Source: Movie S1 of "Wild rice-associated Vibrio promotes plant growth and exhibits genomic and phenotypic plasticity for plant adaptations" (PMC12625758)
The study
The authors work with strain MSSRF30T of V. porteresiae, a bacterium from mangrove-associated wild rice, and salt-tolerant Pokkali rice. They ask how the bacterium interacts with the plant in brackish conditions, using plant growth tests, bacterial counts from roots, microscopy, genome sequencing and root transcriptomes.

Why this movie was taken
It belongs to the root microscopy. It shows a lateral root junction of an eight-day-old Pokkali rice seedling under a brackish condition (in the paper, plant nutrient solution with 20% natural seawater). The text cites it with the imaging of GFP-tagged MSSRF30T, so GFP should mark the bacteria; the plant has no stated label, and any glow from it may be autofluorescence or scattered light. Single greyscale panel with black side borders. The related still images are confocal; the microscope mode for this movie is not stated. Time since inoculation, frame interval and scale are not given, and no clock or scale bar is visible in the two frames supplied.

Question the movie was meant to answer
Where are the bacteria in relation to the root at this site, and how do they behave there?

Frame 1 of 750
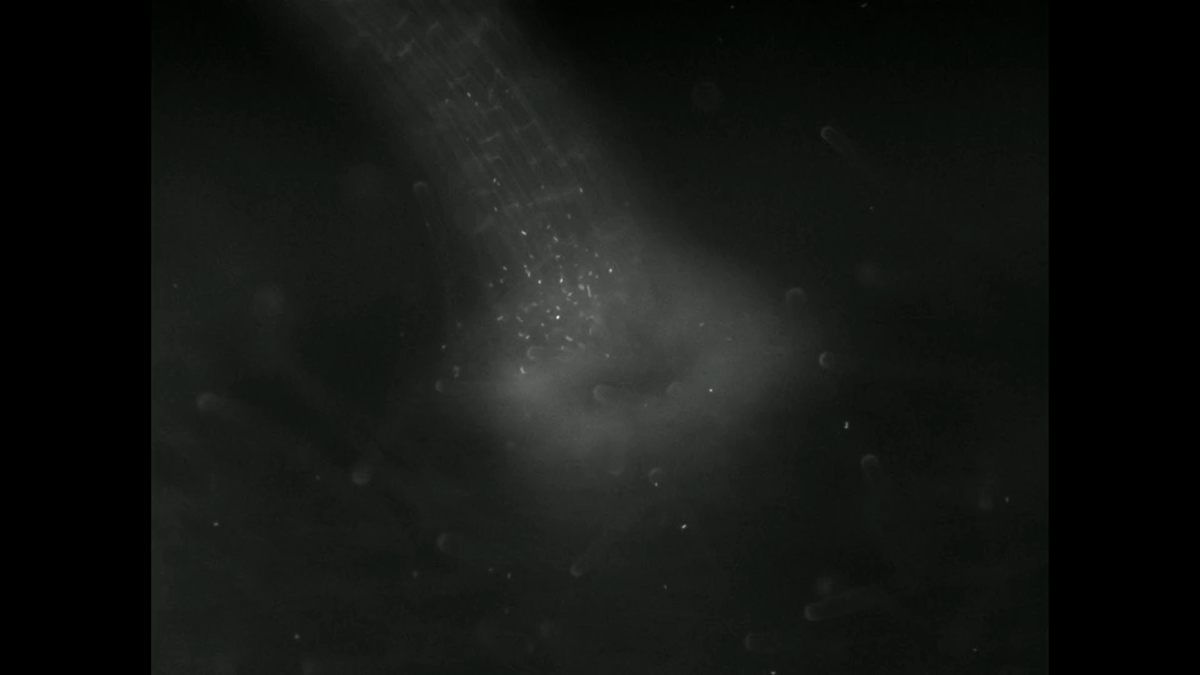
A rice lateral root starts in the pericycle, deep inside its parent, and must push out through the cortex and epidermis, which can leave a gap around its base. In other grass-bacterium associations, such gaps leak nutrients and can serve as entry points ("crack entry"). Vibrios typically swim with polar flagella and steer by chemotaxis, so GFP-tagged MSSRF30T could gather here by swimming toward exudates, by attaching, or by dividing in place. The movie can test whether these cells swim, stay fixed or build up, in brackish solution that suits a marine-type bacterium.

At the start, the bacteria are already concentrated at the lateral root's base: dozens of separate short rods and points of GFP lie where the root widens into the junction, while far fewer lie along its shaft or in the surrounding fluid. They have not merged into a continuous film. The root's long epidermal cell files and cross-walls glow faintly, probably from autofluorescence or scattered light, as does the hazy, out-of-focus junction. The round-ended tubes around it are probably root hair tips, mostly without attached bacteria. One frame cannot show whether the clustered cells are moving, or whether they sit on the surface or inside tissue.

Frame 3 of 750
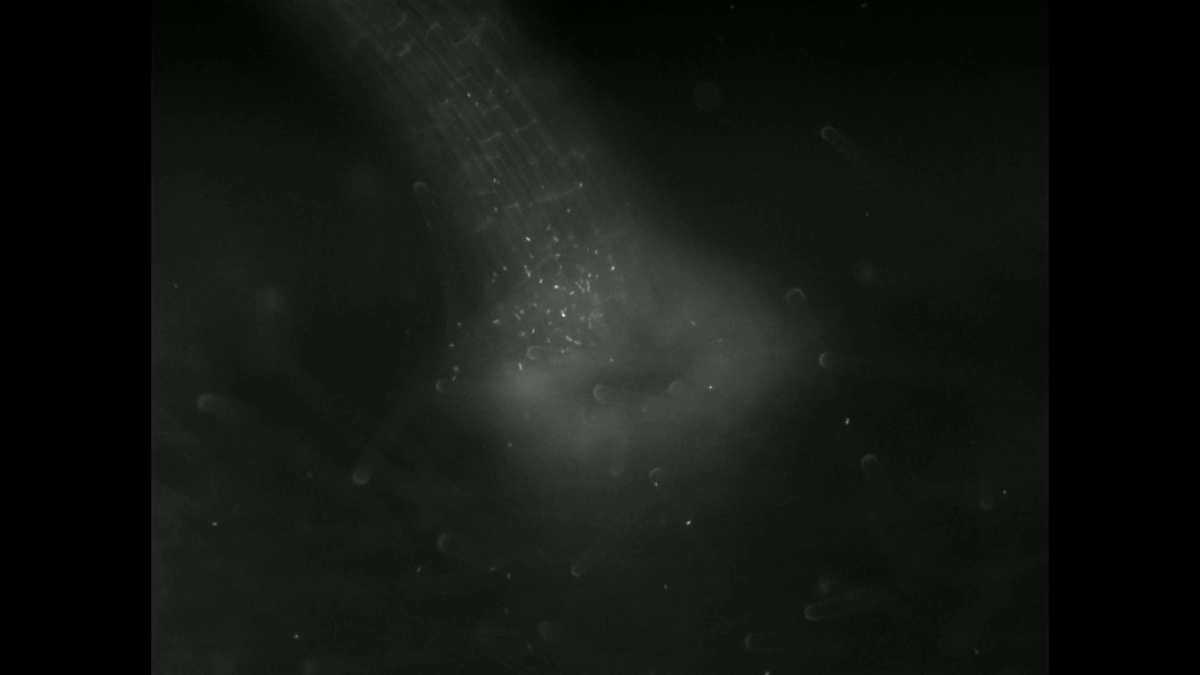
The bacteria at the lateral root's base behave as a mixed population: many hold their places while others shift. Several rods and a few pairs in the cluster, along with cells further up the shaft, reappear in almost the same positions, as expected if they are attached or trapped in mucilage or a surface crevice. Other cells, including the brightest one in the cluster and some at its edge and in the fluid, appear displaced by about a body length in different directions, while the root hair tips stay put. Movement of the whole sample therefore cannot explain all of this.

Brownian jostling, pivoting about one attached end or slow swimming could each produce such short steps, and two frames cannot separate them. The shaft's cell walls are slightly sharper, so a small focus change may account for rods that seem newly visible. The cluster shows no clear growth or dispersal, and attachment remains unproven.

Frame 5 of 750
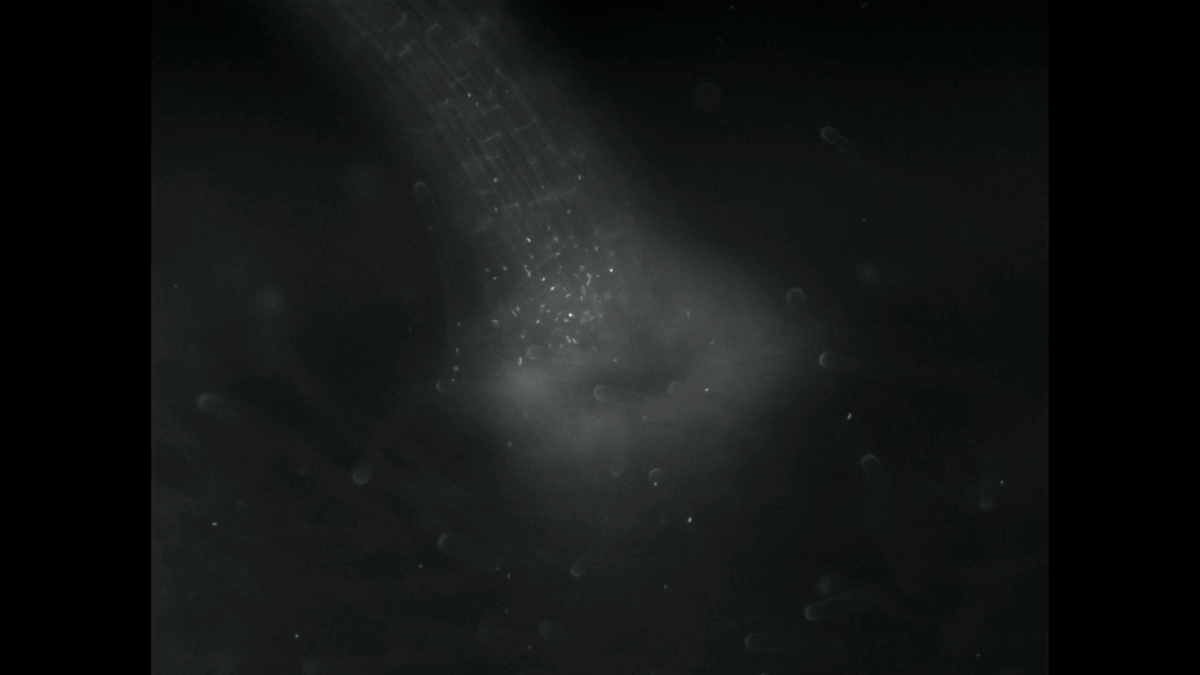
The cluster still behaves as a mix of held and mobile bacteria, and the kind of motion is becoming clearer. Near the cluster's lower edge, two neighbouring GFP-tagged rods keep almost the same place but change angle, as expected of cells held at one point or confined in mucilage. Tilting in depth could look similar. The brightest cell takes a second step of about a body length along the same heading as its first, so it is advancing across the cluster, as a swimming cell would, although two steps alone cannot exclude chance.

In the surrounding fluid, several cells shift by about a body length or more in differing directions, while others barely move, including one at a root hair tip that is probably stuck there. Shared flow or sample drift therefore cannot be the whole explanation. Brownian motion or swimming could still account for the mobile cells, and no speed can be given because the frame interval is unknown.

No net gathering toward the junction or dispersal from it is visible, so this interval gives no evidence of chemotactic recruitment.

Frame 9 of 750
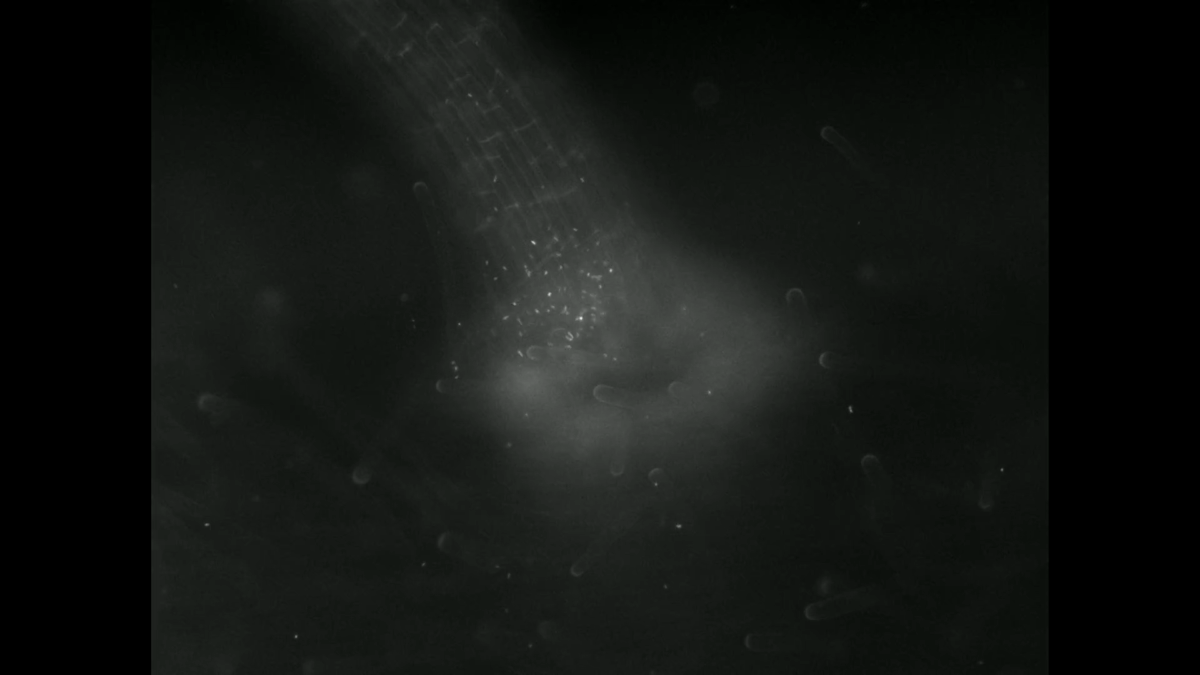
Some of the mobile bacteria now add steps in a consistent direction, which is what swimming would produce, although a Brownian walk can also do this over so few steps. The brightest cell in the cluster keeps advancing on nearly one heading and has now covered about three body lengths since the first frame, the longest sustained run so far. At the junction's edge, one cell closes on two neighbours beside a root hair tip, while another moves steadily along a different hair. Two cells in the fluid share a heading, so weak local flow remains possible, but nearby cells barely move.

Held cells persist alongside them. The rod pair at the cluster's lower edge swings into a tight V without leaving its spot, consistent with tethering or confinement; cells on the shaft and one at a root hair tip also stay put.

A newly visible rod at the cluster's edge coincides with sharper root hairs, so focus may explain it. The cluster is neither clearly growing nor dispersing.

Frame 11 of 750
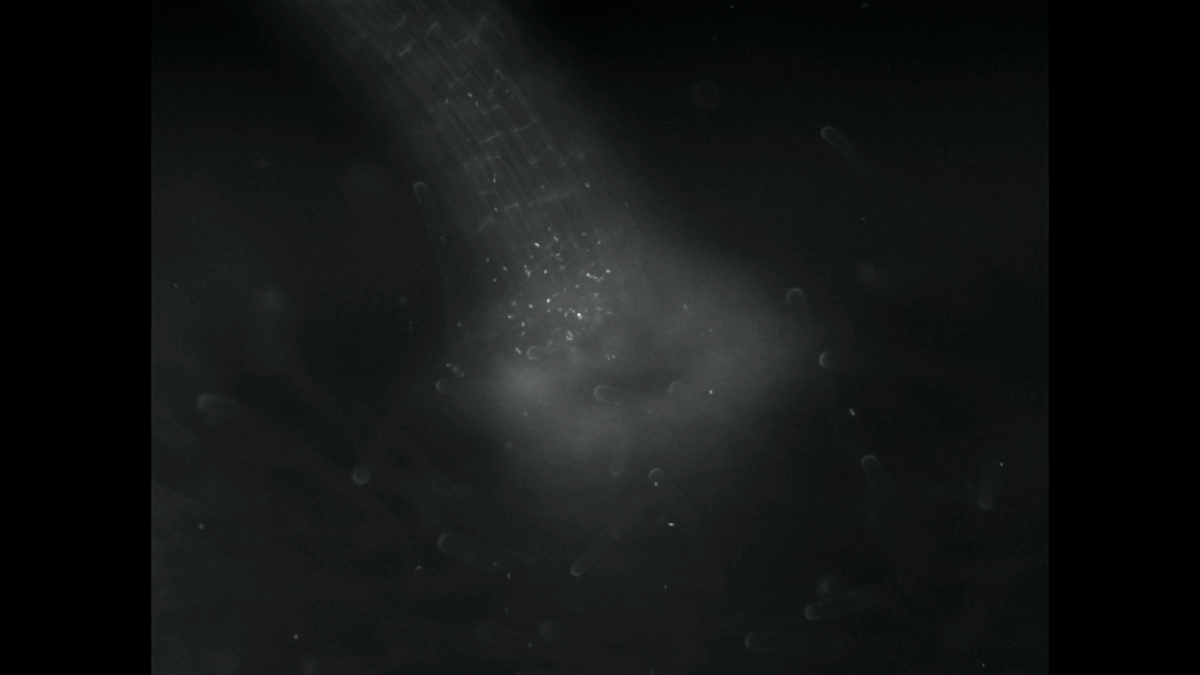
The bacteria keep mixing steady anchorage with brief, reversible movement, and an apparent encounter does not last. The three cells beside the root hair tip at the junction's edge spread into a looser diagonal line, so the approach I described earlier was a passing one, not stable aggregation. They also dim, so some of this may be movement in depth.

The cluster's brightest cell stops advancing and takes a small step back, so its run across the cluster has ended, either in a pause or at the start of a reversal. Higher in the cluster, several rods lie nearly end to end as the outermost cell shifts inward; with most of its neighbours already in place, this is probably crowding rather than division.

The V-shaped pair and the cell at a root hair tip below the junction still hold their spots, consistent with tethering or trapping. In the fluid, one bright cell moves more than a body length, others shift in different directions and some barely move, which argues against uniform flow. There is still no net recruitment.

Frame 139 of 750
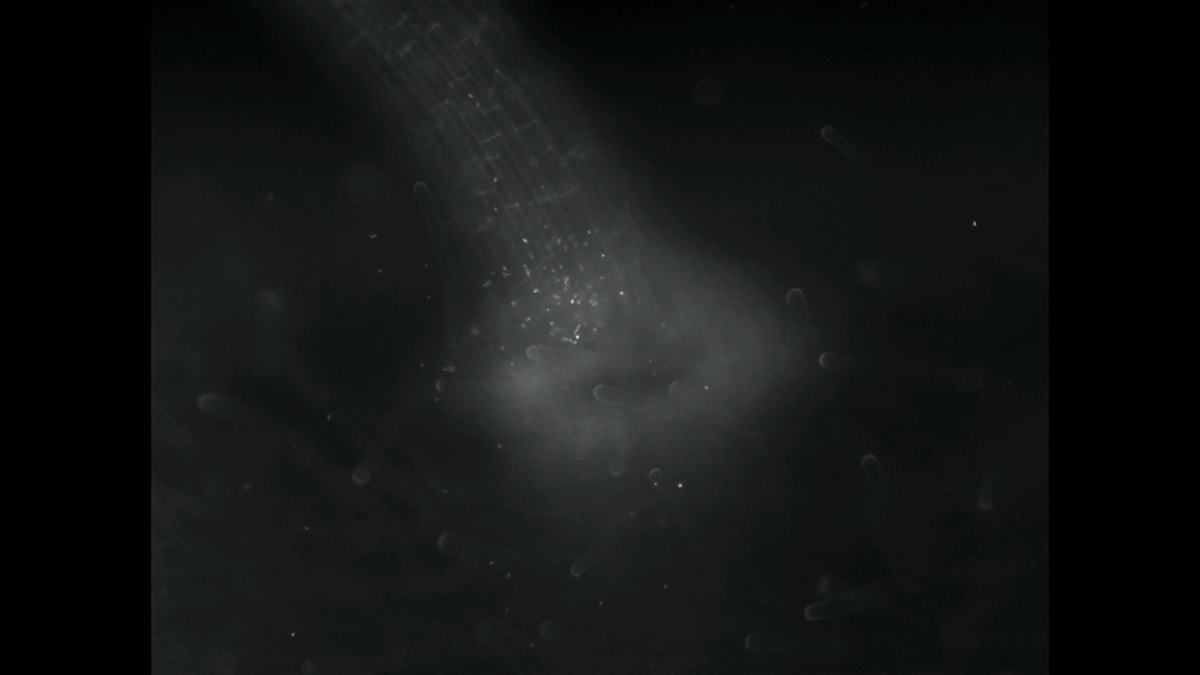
The bacteria keep the junction occupied while individual cells swim through and around it, so the colonised site is more stable than its membership or layout. Free cells now follow long straight runs, curves and sharp back-turns, and neighbours do not share headings, which fits self-propelled swimming and not drift or Brownian motion alone. One swims nearly straight from below the junction to the cluster's lower edge, about 13 body lengths: an individual arrival. The cluster remains dense, with no more cells than at the start and no continuous film. The end-to-end row higher in the cluster has gone, which favours my reading of brief crowding over division.

At the lower edge, where the V-shaped pair sat, several rods meet in a bright L-shaped group. A rod has occupied this exact spot throughout, changing angle about it, so the L probably formed as other cells joined a long-anchored one.

Cells on the shaft and at the root hair tip below the junction remain in place, strengthening the case for long-lasting attachment or trapping. Beside that hair, another cell sharpens from a blurred disc to a point with little sideways travel, so it has moved in depth. Most bright fluid cells have been replaced, suggesting exchange with the surrounding solution.

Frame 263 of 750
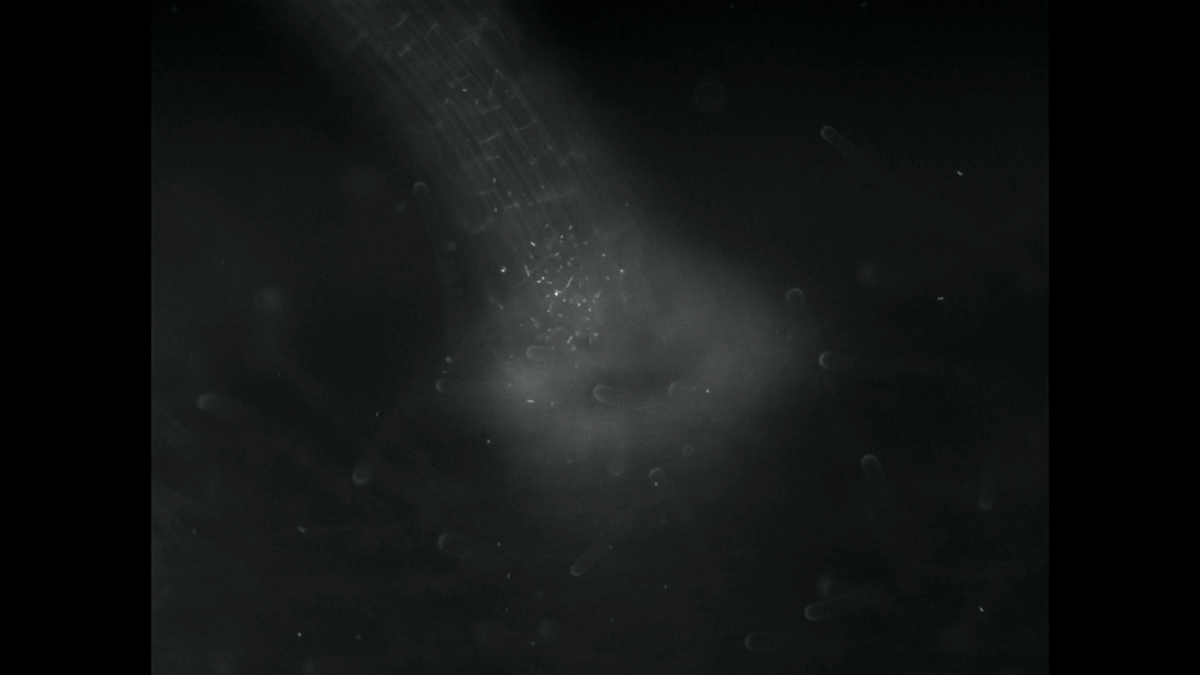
The colonised junction persists while its bacteria keep rearranging, and one isolated rod shows how a swimming cell steers here. Just below the cluster it turns from nearly upright to nearly level, and its path bends with its long axis as it advances several body lengths. It moves only about half as far per step as the fastest cells around it. In other flagellated bacteria, swimming close to a surface bends the path into arcs [PMC4438609], so this cell is probably swimming along the root or a hair.

The L-shaped group is gone, so the gathering was temporary, but a rod remains at its corner and keeps changing angle, which marks that spot as a lasting anchor. The cell at the root hair tip below the junction and some shaft cells stay fixed. A further held cell, beside a hair on the junction, circles a fixed point at about a third of a body length, sometimes one way and sometimes the other. That is how a tethered cell behaves when its flagellar motor is turning, so being held does not mean being inactive.

Fluid cells move in opposing directions, which does not fit uniform flow. The cluster still holds about the same number of cells, so net recruitment or growth is not established.

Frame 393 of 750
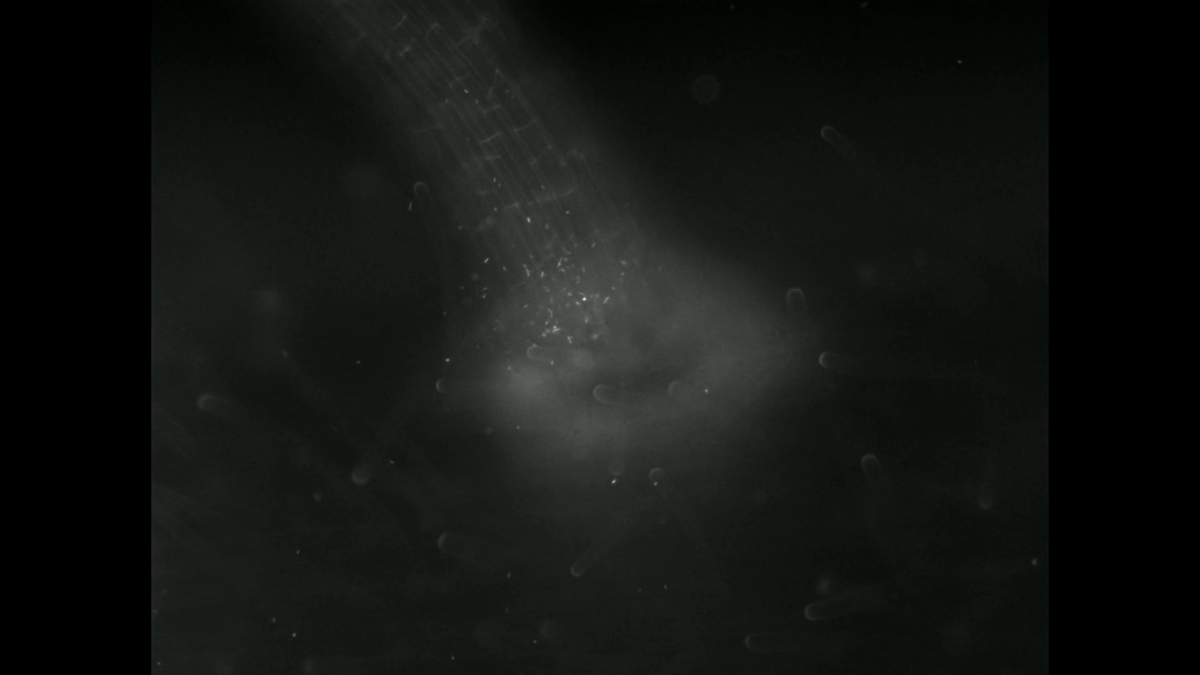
The bacteria travel between sites, and a swimmer is now seen joining the cluster. The isolated rod that was curving below the junction keeps going along a smooth arc, enters the cluster's lower edge after a path of many body lengths, then doubles back a short way and lingers at that edge. This is an arrival of one cell, which may have happened by chance and need not reflect chemotaxis.

Other cells persist on their headings too. Just below the junction, one GFP-tagged cell advances steadily over several body lengths, past a cell still fixed at a neighbouring root hair tip. The cluster's brightest cell progresses inward rather than jittering, while a bright cell on the outer flank first holds, then slips another way. Such independent, persistent paths fit self-propelled swimming better than Brownian motion or shared drift.

Toward the cluster's lower end, near the long-anchored rod, several rods have gathered into a compact knot that briefly holds its place, probably through crowding or mucilage; division is not visible. Shaft cells remain put, supporting durable attachment or trapping, while fluid cells have largely turned over. The cluster holds no more cells than before, so net recruitment is still not evident.

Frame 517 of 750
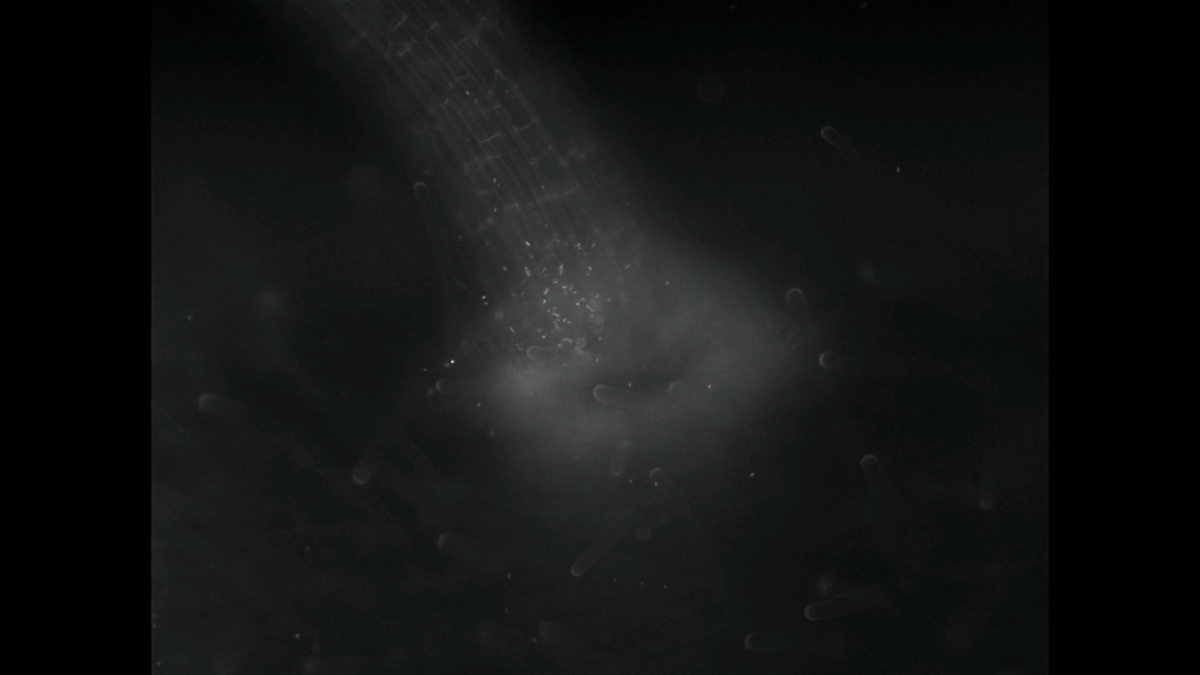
The junction stays occupied while individual bacteria come and go, and a bright cell is now seen leaving the cluster. It sets out from the cluster's lower flank, advances, pauses part-way, then moves on to the root hair tip on the junction's outer flank, about 11 body lengths in all and still heading outward. One-way recruitment would not produce this. A cell on the junction's opposite side moves less far along a different heading, so these are separate swimmers and not one current. In the fluid below, another cell spreads from a point into a ring with little sideways travel, showing movement in depth by swimming, settling or diffusion.

In the cluster, the compact knot has loosened into separate rods, so that grouping was probably crowding or weak trapping rather than a growing microcolony. The rod anchored close by is still there. The brightest cell is no longer in the cluster, and the departing cell is probably the same one. Cells on the shaft and at the root hair tip below the junction still hold their places, supporting durable attachment or trapping. The cluster has neither grown nor shrunk, so arrivals and departures may roughly balance.

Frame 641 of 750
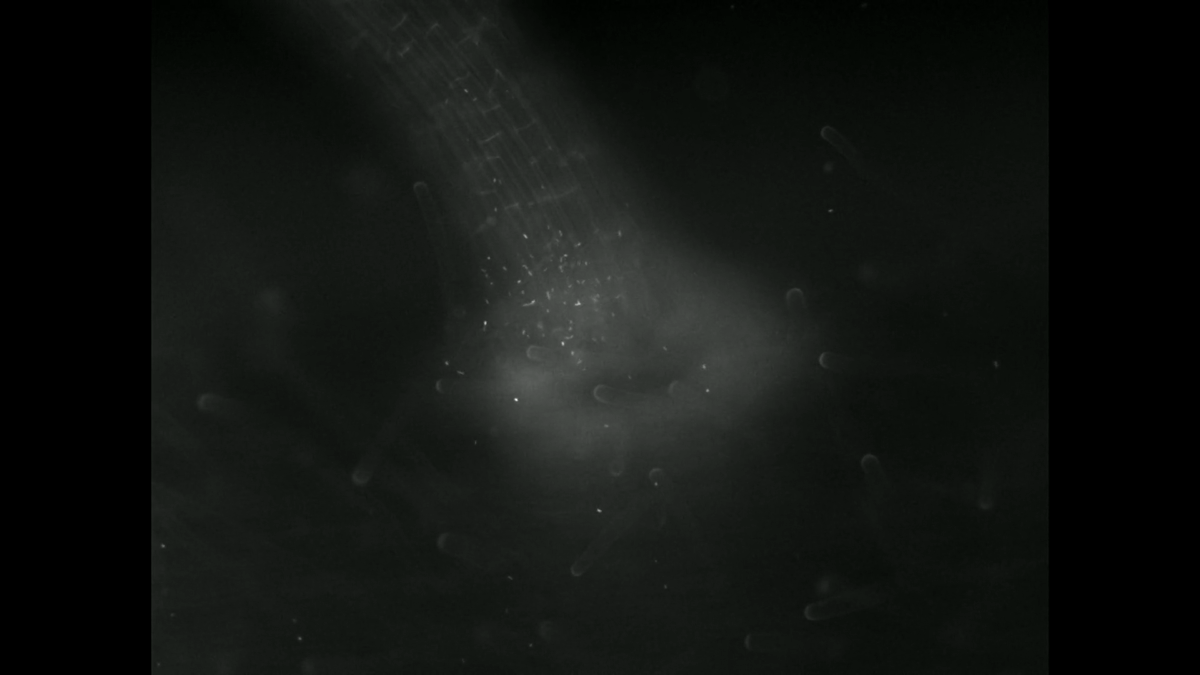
The bacteria still occupy the junction as a turning-over population, and several cells steer in ways that passive drift cannot easily explain. One bright GFP-tagged cell swims up to the cluster's edge, turns sharply, and travels about six body lengths away across the junction on nearly one heading, so reaching the cluster need not lead to staying. Others cross the boundary in both directions: one leaves from the upper flank, while another swims in from across the junction. On the outer flank, a cell moves inward and then bends back in a smooth arc, and a cell in the fluid below reverses direction. Vibrio cholerae alternates forward runs, reversals and turns of about 90 degrees [PMC8478464]; the back-turns here look similar, so flagellar switching is probable.

Farther across the junction, one cell pulls away from a neighbour that keeps its place but circles tightly about a fixed point, as a tethered cell with a working motor would. The cell at the root hair tip below the junction remains in place, as do some shaft cells, reinforcing durable attachment or trapping. The cluster has rearranged without clear growth, net recruitment or a continuous film.

